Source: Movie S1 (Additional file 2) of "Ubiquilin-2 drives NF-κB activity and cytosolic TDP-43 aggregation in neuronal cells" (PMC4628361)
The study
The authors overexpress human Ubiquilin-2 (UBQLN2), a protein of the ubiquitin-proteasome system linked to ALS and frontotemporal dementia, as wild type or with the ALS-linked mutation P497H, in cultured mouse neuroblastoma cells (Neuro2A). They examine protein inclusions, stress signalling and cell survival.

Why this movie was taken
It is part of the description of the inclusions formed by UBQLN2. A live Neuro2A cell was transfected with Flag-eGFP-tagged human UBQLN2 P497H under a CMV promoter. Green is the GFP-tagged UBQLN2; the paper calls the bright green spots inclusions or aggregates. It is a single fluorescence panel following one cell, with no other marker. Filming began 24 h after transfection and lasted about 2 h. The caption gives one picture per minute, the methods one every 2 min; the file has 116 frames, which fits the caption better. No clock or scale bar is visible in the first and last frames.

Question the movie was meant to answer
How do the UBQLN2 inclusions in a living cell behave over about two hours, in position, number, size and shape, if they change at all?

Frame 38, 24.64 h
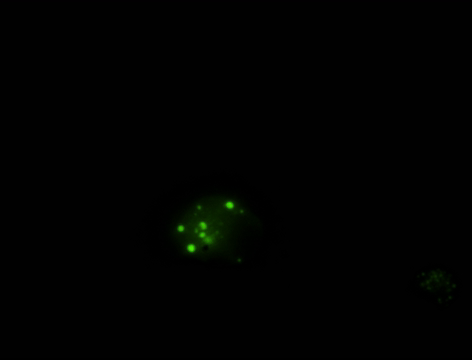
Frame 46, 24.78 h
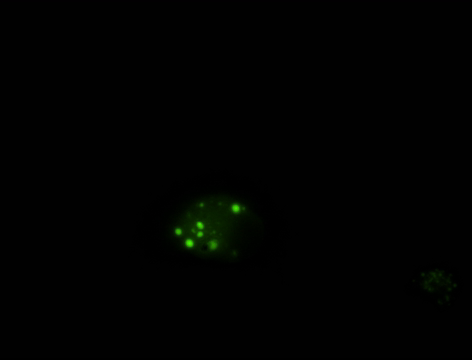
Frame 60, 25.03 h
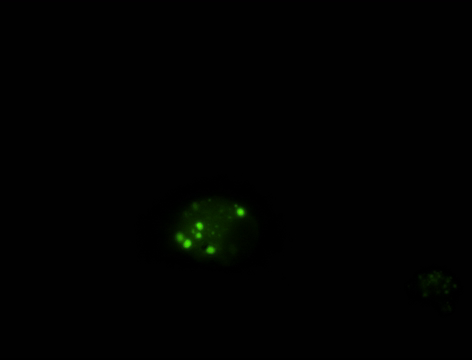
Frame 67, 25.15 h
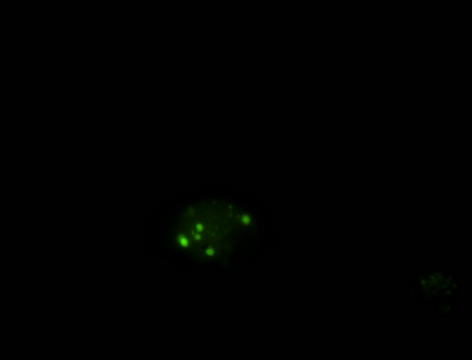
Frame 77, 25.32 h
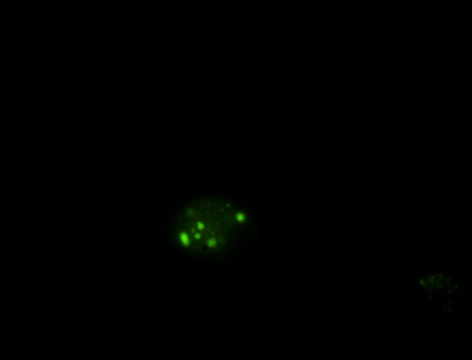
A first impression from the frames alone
One inclusion repeatedly cups, once rings, and finally leaves the same dark round body. Seen: the inclusion is a crescent against the dark body near 24.56, 24.68-24.73, 25.18-25.20, 25.58, 25.70-25.76 and 25.83-25.88 h. It is a closed, dim ring at 25.65 h and a compact body between episodes, and it parts cleanly from the dark body by about 25.95 h. Established: condensates can wet and deform membranes and organelles in other systems. Inference: this may be reversible partial wetting of a vacuole, endolysosome or lipid droplet by UBQLN2 material. The cycling between partial, near-complete and no contact is the unusual part, because simple wetting at fixed tensions should settle at one contact angle. Changing membrane tension, local forces or surface chemistry could drive the cycle. The alternative is a rigid cup turning in depth; the fluorescence losses in some hollow stages support at least some turning, masking or defocus.

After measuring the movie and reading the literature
Protein clumps pass a nearly fixed dark speck
The protein clumps that seem to cup and ring a dark body are most likely ordinary round clumps drifting past a small light-blocking speck that stays almost at the same place in the picture for two hours, probably dust in the light path or debris on the dish.

What cannot be tested comes first: there is no blank-field or brightfield image, no z-stack and no second movie, so the nature of the dark speck is inferred. All claims concern one cell, one speck and the two inclusions that cross it.

The cups and the ring are in the pixels. One inclusion appears as a crescent in several bouts between frames 33 and 110 and as a dim closed ring in frames 95-97, and it is compact in between. The question is whether it changes shape or only seems to.

The decisive fact is where the dark body sits. An organelle should share some of the cell's motion. Over two hours inclusions moved by tens of pixels, while the dark body stayed within 203-207 by 245-248, sd 0.8 pixel. A free search found it there in 110 of 116 frames, and the same search followed a painted spot moving with the cell in all 116. The strongest stretches are frames 1-9 and 91-116, when the nearby inclusion pair moves left by 6 to 9 pixels and the spot does not follow; between frames 10 and 90 the pair is fairly still too, so that stretch says less.

The rest follows. A round inclusion multiplied by one fixed dark mask reproduces crescents and ring: median R2 rises from 0.62 to 0.90 at closest overlap and from 0.90 to 0.96 at partial overlap. In seven epochs no freely placed mask on a coarse grid beat the fixed one by more than 0.009. Two of two inclusions that cross the spot are notched there, and both lose light and regain it. A fluid moving round an obstacle would keep its light; even a 12-pixel aperture shows a fall of more than a third and a recovery. The shadow is also deep for a 2-micrometre void in a thick cell (inference).

Some measurements go against this. The spot is not perfectly still: late in the movie two estimators put it 1-2 pixels to the right of the fixed-mask prediction, and only part of such shifts is fitting bias. The ring is about one pixel wider and dimmer than masking alone gives. Transmission varies from 0.14 to 0.40. These leave room for slowly moving debris or an anchored object in the cell.

The parts of the paper read report movement and fusion, not cups or a speck. Droplet wetting of membranes is known elsewhere but is not needed here. I class this as an artefact, about 87% likely. A blank-field image or a small stage shift would settle it. Shapes or intensities of inclusions crossing pixel (205, 247) should not be interpreted.

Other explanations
1. Reversible wetting of a vacuole, endolysosome or lipid droplet. For: real crescents and ring; ring about 1 px wider; residual 1-2 px late shift. Against: spot stays while the neighbouring pair moves 6-9 px; light is lost even in a 12 px aperture; 2 of 2 inclusions notched at one image position; no lasting deformation. About 5%.
2. Rigid cup turning in depth. For: changing crescents. Against: missing part is fixed in the image, not on the inclusion; round whenever clear. About 1%.
3. An anchored intracellular dark or refracting object that only overlaps the inclusions in projection. For: slight shift; in frames 10-90 nearby contents are also fairly still; a refracting droplet could divert light. Against: shadow depth; no share in cell motion at frames 1-9 and 91-116. About 7%. It also gives no wetting.
4. Focus change or compression. Focus or brightness does vary (objects dim together around frames 67-81) and may add to the dim ring, but cannot place a sharp dark disc at one position. Rejected as the main cause.

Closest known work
Nearest opened: PMC8433588 (passages): liquid droplets wet the plant vacuole membrane, with interconvertible shapes. Same: the idea invoked. Differs: there membranes deform; here the dark spot does not share the cell's motion and light is blocked. PMC7801659 (passages): eGFP-ubiquilin puncta in HEK cells are liquid-like by FRAP and fuse; no cup or ring round a dark body in the passages read. Not opened (abstracts only): PMC9354246, PMC11187966 (reversible engulfment of coacervates by vesicles); PMC9188588, PMC10804314, PMC12779969 (fixed camera patterns and uneven-field correction). Left as new: nothing biological.

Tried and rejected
First crops missed the cell (sheet coordinates differ from frame coordinates). Fit with free mask width was degenerate and not used. One script failed. The first mask optimiser stayed at its start, so a coarse grid was run. Redistribution of light was tested with apertures of 7.5, 10 and 12 px and not found. Perfect immobility of the spot was tested and not met: 1-2 px of shift is left.

